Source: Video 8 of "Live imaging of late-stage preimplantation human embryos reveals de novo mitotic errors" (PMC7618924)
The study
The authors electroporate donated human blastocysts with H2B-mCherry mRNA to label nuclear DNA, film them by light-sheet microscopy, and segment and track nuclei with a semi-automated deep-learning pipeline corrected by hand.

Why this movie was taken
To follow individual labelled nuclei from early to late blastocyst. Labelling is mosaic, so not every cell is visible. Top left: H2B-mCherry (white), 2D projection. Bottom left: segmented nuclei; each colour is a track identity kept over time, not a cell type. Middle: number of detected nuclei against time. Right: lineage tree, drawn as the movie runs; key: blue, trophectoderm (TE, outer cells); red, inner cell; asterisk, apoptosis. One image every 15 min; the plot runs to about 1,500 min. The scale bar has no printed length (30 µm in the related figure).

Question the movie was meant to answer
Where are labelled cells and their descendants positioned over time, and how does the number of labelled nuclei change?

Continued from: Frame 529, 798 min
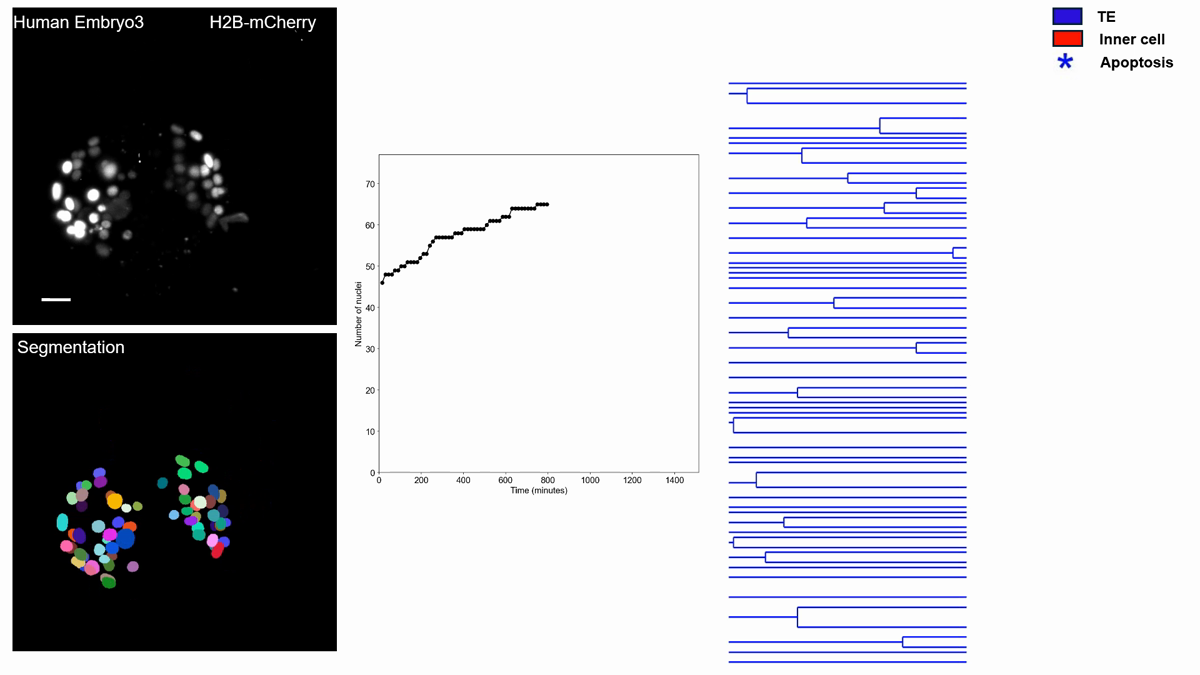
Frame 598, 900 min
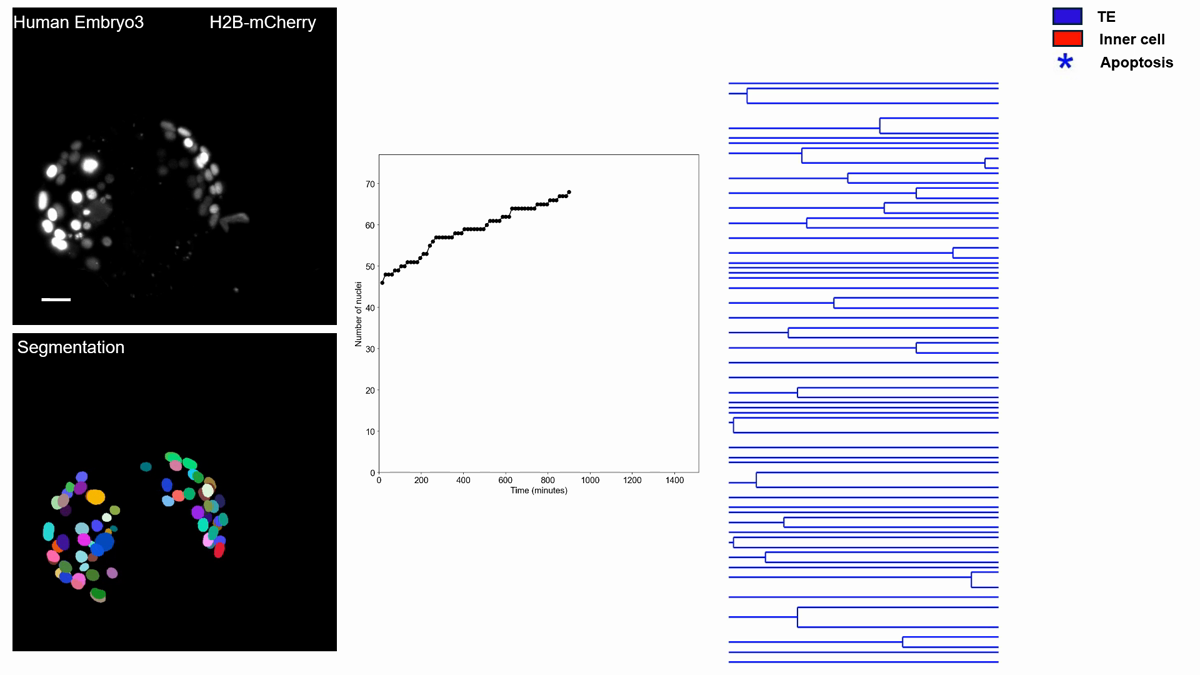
The blastocyst is refilling again, so its TE has probably resealed, but recovery starts later than after the first collapse. The shell stays slack for about 50 min, with labelled TE nuclei in the less crowded group even sinking slightly before turning around near 850 min. A larger breach might explain the delay. Recovery is then gradual, with the labelled span growing by a few percent per image from 855 to 900 min, as steady pumping would produce. It ends about 6% wider and 13% taller than at 798 min, still well short of its earlier size.

One change is sudden: between 870 and 885 min the less crowded wall swings upward and slightly toward the crowded group, and its nuclei line up along a curved rim. Since the outline barely grows at that step, this is mainly a slack wall tilting or unfolding rather than a jump in volume. The return of nuclei to the rim supports folding rather than inward migration.

TE cells keep dividing throughout: the count rises from 65 to 68, with two new TE forks near 810 and 855 min and the third step not yet drawn. No apoptosis is marked, so this severe collapse has neither stopped proliferation nor visibly cost labelled cells.

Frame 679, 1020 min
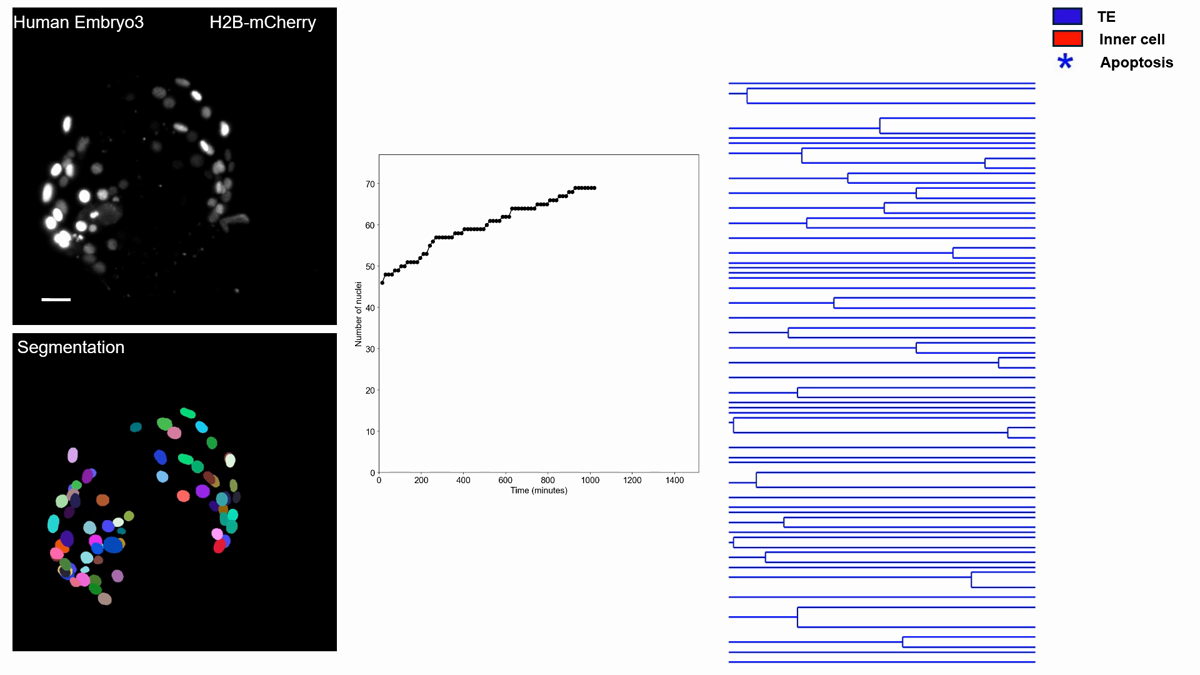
The blastocyst keeps refilling without another leak, so the resealed TE is probably holding as pumping restores pressure. Growth is again lopsided: labelled TE nuclei at the upper, less crowded end climb steadily, fastest between about 919 and 961 min, and their packed arc opens into widely spaced nuclei, several flat along the rim. The outline gains roughly a third in height but only about 3% in width. The region that recoiled most is the one stretching again, which suggests lasting local compliance or weaker confinement.

The very bright nucleus followed earlier appears to divide. It narrows at 919 min, as expected for mitotic condensation, and by 940 min new tracks replace it; one bright nucleus then moves up to the rim. The timing matches a new TE fork near 930 min in a lineage that first divided near the start, implying a cycle of about 15 h. The count goes from 68 to 69, then stays flat, with no apoptosis or inner cell marked.

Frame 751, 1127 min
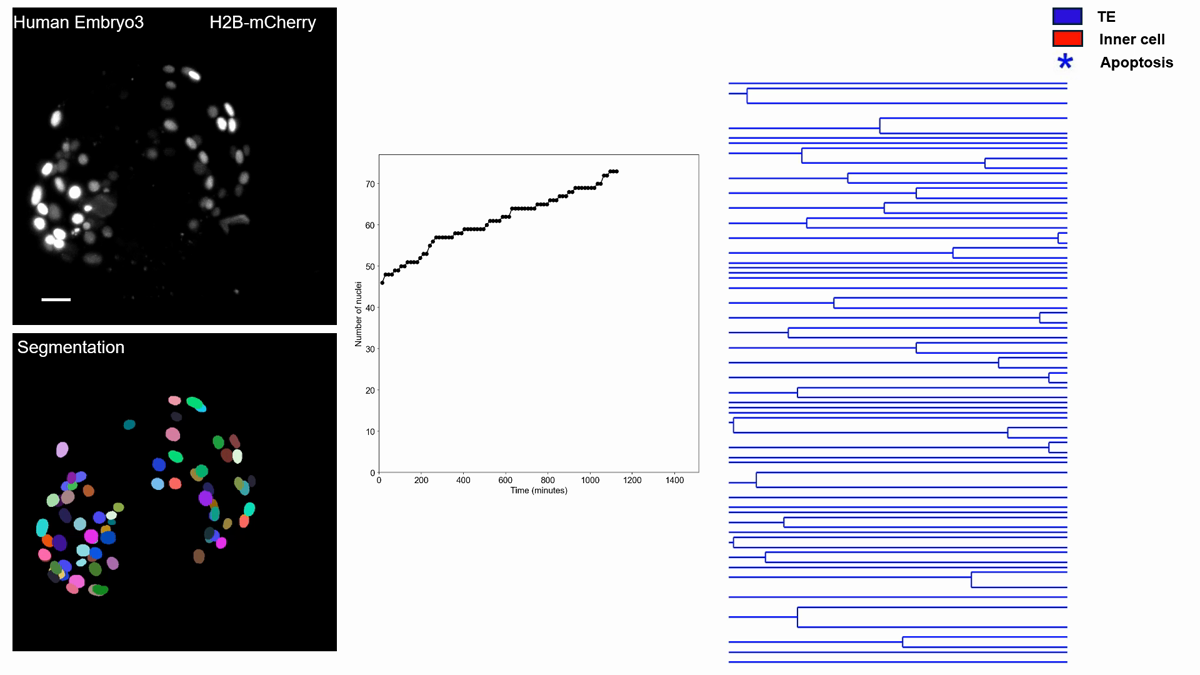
The blastocyst is still filling, and the expansion now reaches regions that had barely stretched. The outline widens by about 14% but gains only a few percent in height, the reverse of the last interval. The crowded rim holds still until about 1091 min, then moves outward, while labelled TE nuclei beside the stationary elongated body spread apart. As the compliant upper wall tightens, pressure may be loading the stiffer TE; some roll probably contributes, since the crowded group also shifts upward.

Four new TE forks take the count from 69 to 73: one near 1035 min, two near 1065 and one near 1100. The last is visible at the upper end of the less crowded group, where two nuclei replace one by 1109 min and then separate. All four lineages had not divided before in the movie, so their cycles are probably longer or offset in phase. No collapse follows these divisions, so mitosis alone does not reliably trigger a leak. No apoptosis or inner cell is marked.

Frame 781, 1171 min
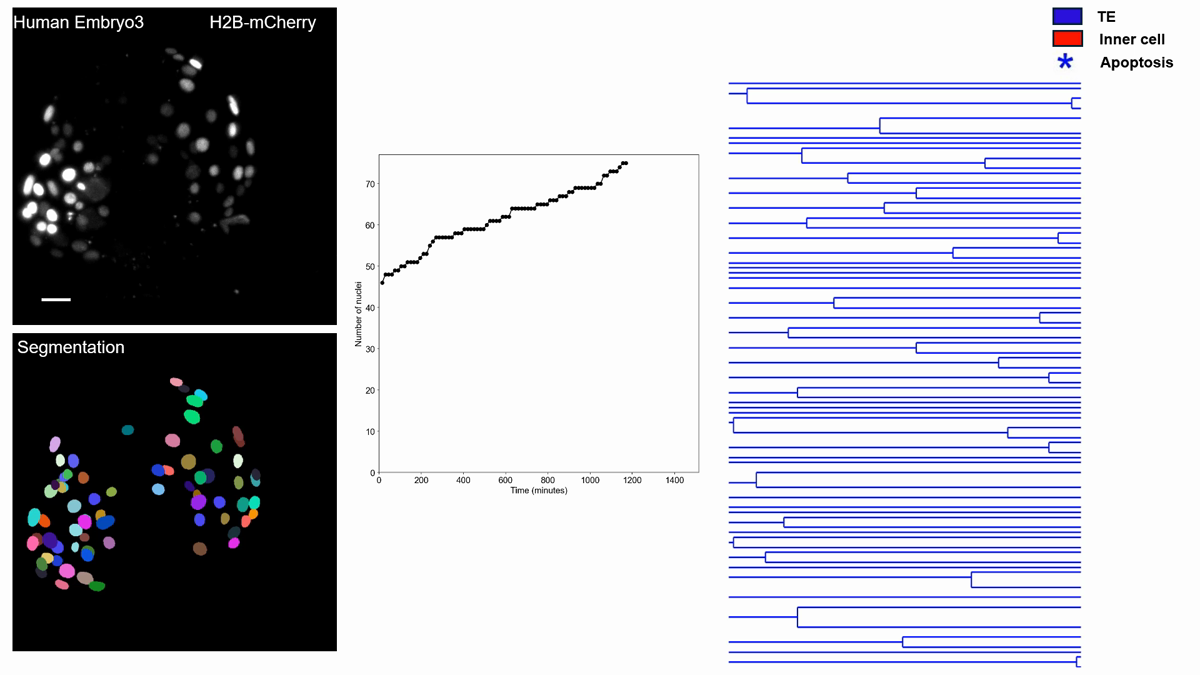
The blastocyst keeps filling, and its TE shell now yields more evenly. The outline gains about 6% in both width and height in under an hour: the crowded rim and the opposite rim move outward, and the upper arc rises. The seal is therefore probably holding, and no leak follows the latest divisions.

The evidence for roll is stronger. One face-on TE nucleus climbs past its neighbour toward the upper rim, while several others nearby drift slightly down. Opposite motion within one projected area suggests that the near and far walls are turning together, though local rearrangement could contribute.

Two new TE forks, near 1140 and 1160 min, take the count from 73 to 75. New tracks in the upper crowded group may mark one division, but overlap hides the pairing. The first lineage last divided near 75 min, a cycle of about 18 h; another drawn earlier took only about 10 h, so TE cycle length varies widely. No apoptosis or inner cell is marked.

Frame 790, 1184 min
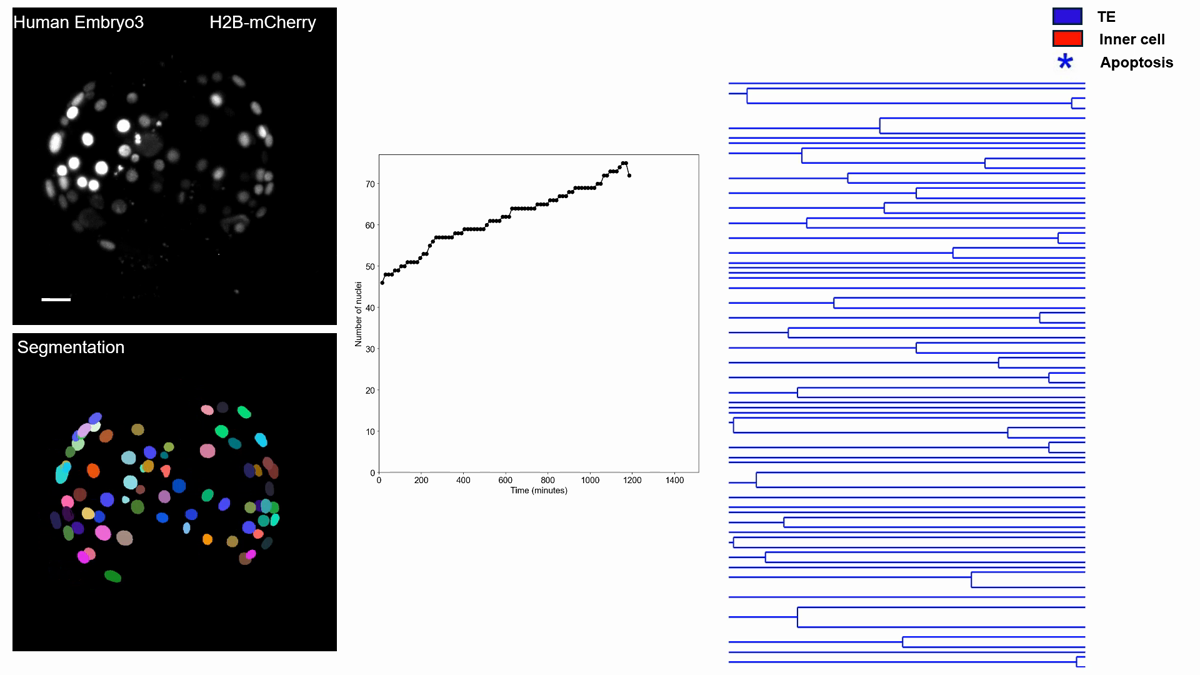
The blastocyst abruptly turns as a whole, for the second time after the roll near 405 min, and this time while it is expanded. Within about one imaging interval, the labelled TE on the crowded side rises, the opposite TE sinks, and both shift the same way. Nuclei of a collapsing shell would converge instead. The outline keeps its width and loses about 15% in height, which turning an elongated embryo could explain, though a modest leak is possible. The elongated body and lower peripheral specks stay near their places, so the embryo probably slipped within its zona rather than the sample being displaced; the trigger is unknown.

The crowded nuclei now spread into an arc with many face-on, so I probably overread the earlier crowding as stiffer TE; some of it was a wall viewed obliquely.

The count falls from 75 to 72, its first drop, yet no apoptosis is marked and no lineage visibly ends. Death, overlapping nuclei or tracks broken by the turn could each explain it, and track identities across this jump are less secure.

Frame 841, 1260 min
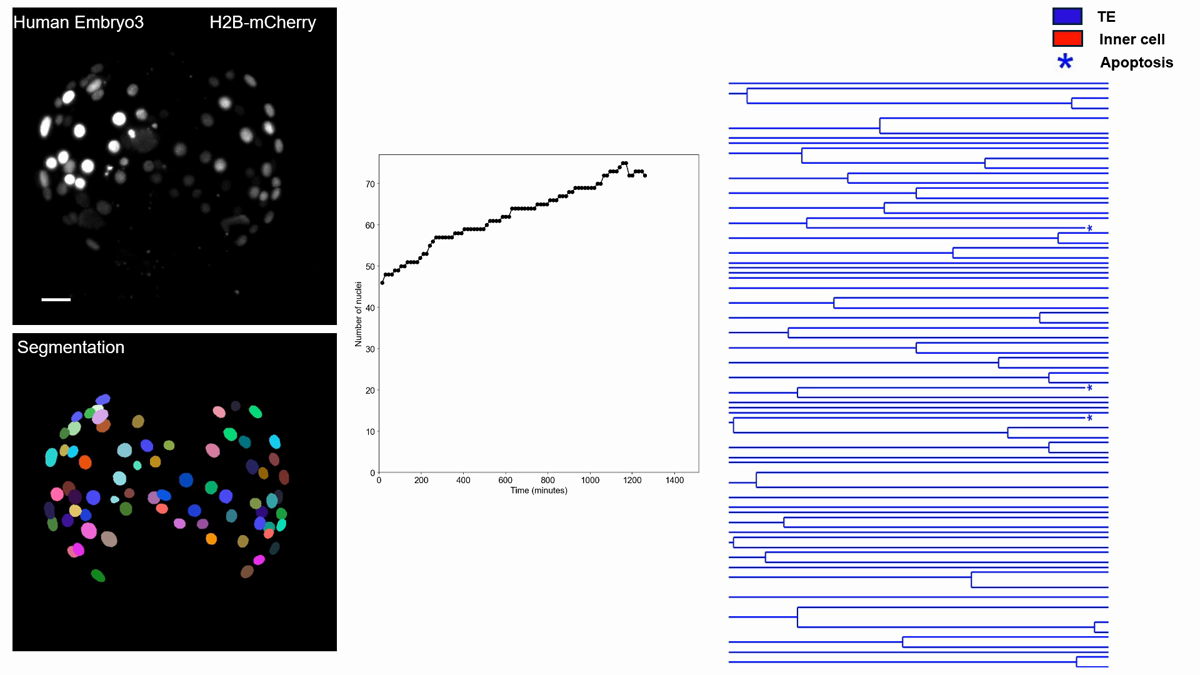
The blastocyst settles after its sudden turn and resumes filling. For one more image the less crowded TE keeps sinking, the tail of the turn. From about 1200 min labelled TE on opposite sides moves gradually outward and the upper arc rises, so that by 1260 min the outline is roughly 6% wider and 4% taller than just after the turn. That is true expansion, so the TE seal is probably holding, though it could partly be recovery from a modest leak at the turn.

Three TE lineages are now marked apoptotic near 1185–1200 min, exactly matching the fall from 75 to 72. Each lost cell has a sister lineage that survives, one of which divided near 930 min. In other blastocysts, apoptosis can remove damaged or abnormal cells. Three losses together at the turn could reflect shared mechanical stress, but no fragmenting nuclei can be matched to them, so broken tracking remains possible.

A TE daughter divides near 1215 min, about 16 h after its mother, raising the count to 73. The return to 72 at 1260 min has no new asterisk, so death and a missed nucleus are both possible. No inner cell is marked.

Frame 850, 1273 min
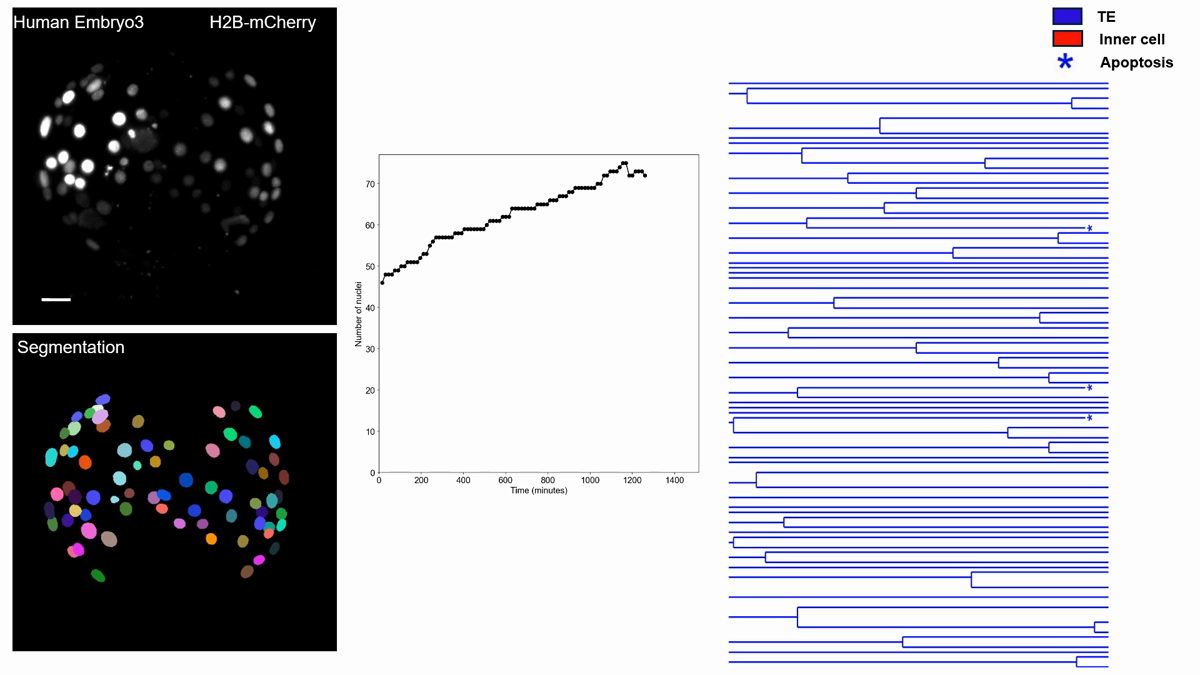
The blastocyst shows no change over this interval, and none could be seen: the embryo is imaged every 15 min, this step is shorter than that, and the picture, count and tree are the same time point held on screen. It says nothing about whether the TE is pumping, leaking or dividing between images.

The pause allows a stocktaking. The embryo is expanded again after two collapses, a roll during the first recovery and a second sudden turn, which implies a TE that can reseal repeatedly. I count about 30 TE divisions and three marked apoptoses in the tree. Starting from 46 nuclei, these predict 73, one more than the 72 detected, so the last drop is not yet explained by any marked death; an unmarked death or a missed nucleus would each do. Proliferation has far outweighed loss. Every labelled lineage is TE so far, with no inner cell drawn.

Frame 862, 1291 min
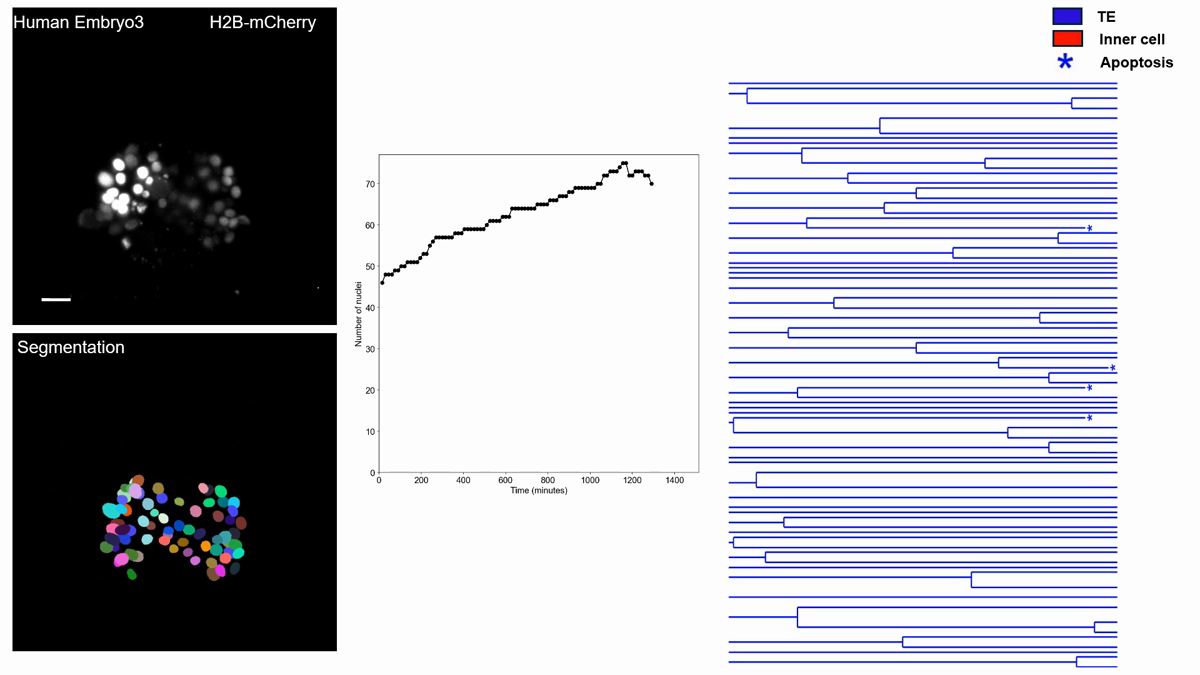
The blastocyst undergoes its third and most severe collapse, so the TE seal has failed again. At 1276 min the embryo is still expanded. By the next image the labelled nuclei span about 40% less width and 45% less height, perhaps four-fifths of the volume if depth follows. Fluid probably escaped through a breach while the stretched wall recoiled: the upper arc drops furthest and both sides close in, while the lowest tracked nuclei barely change height. The elongated body and a dim, untracked body on the opposite side stay put outside the shrinking TE, as extruded material would.

A new TE apoptosis, drawn near 1275 min on a branch that ends near 1260 min, probably explains the earlier fall from 73 to 72. It precedes the collapse, so a dying cell may have weakened the seal, but this is only a correlation. The further fall to 70 has no matching asterisk; overlap in the crowded shell or unmarked death could explain it. The lowest nucleus of the crowded group becomes a bright, compact bar about half its former area, possibly mitotic.

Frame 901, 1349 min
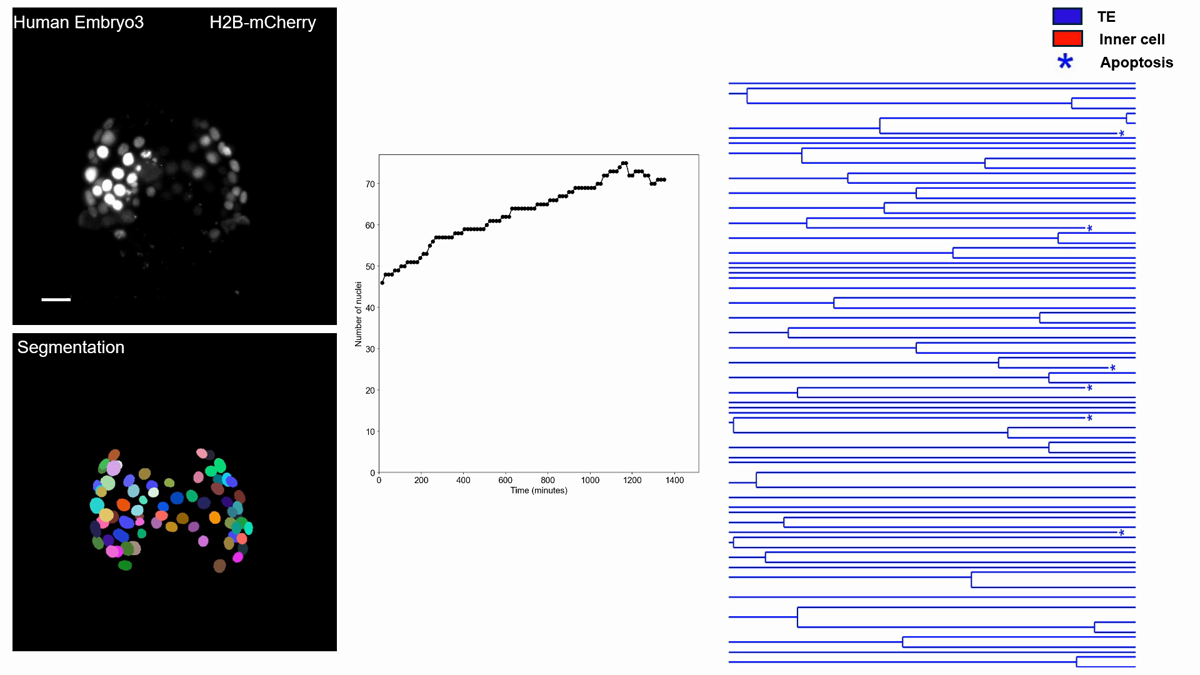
The blastocyst is refilling within about 15–30 min of its third collapse, without the roughly 50 min lag seen after the second, so the TE has probably resealed quickly and pumping continues. In the first image after the collapse the labelled TE mostly shifts upward together with no gain in width or height, so the shrunken embryo moves within its surroundings before it grows. From 1320 min the two labelled groups move apart steadily and the less crowded one reforms a curved rim, leaving the outline about 12% wider and nearly 20% taller.

Two TE lineages are newly marked apoptotic near 1305 min. They account for the fall from 72 to 70, so overlap is no longer needed as an explanation. Bright specks beside the crowded group might be fragmented chromatin, but cannot be matched to either death. Loss now clusters around this collapse; shared stress or damaged cells weakening the seal are both possible.

One dying cell's sister divides near 1320 min, over 13 h after their shared mother, raising the count to 71. The compact bar I called possibly mitotic becomes one rounder nucleus without visible daughters, though it stays brighter than before the collapse, so mitosis is weakened rather than excluded.

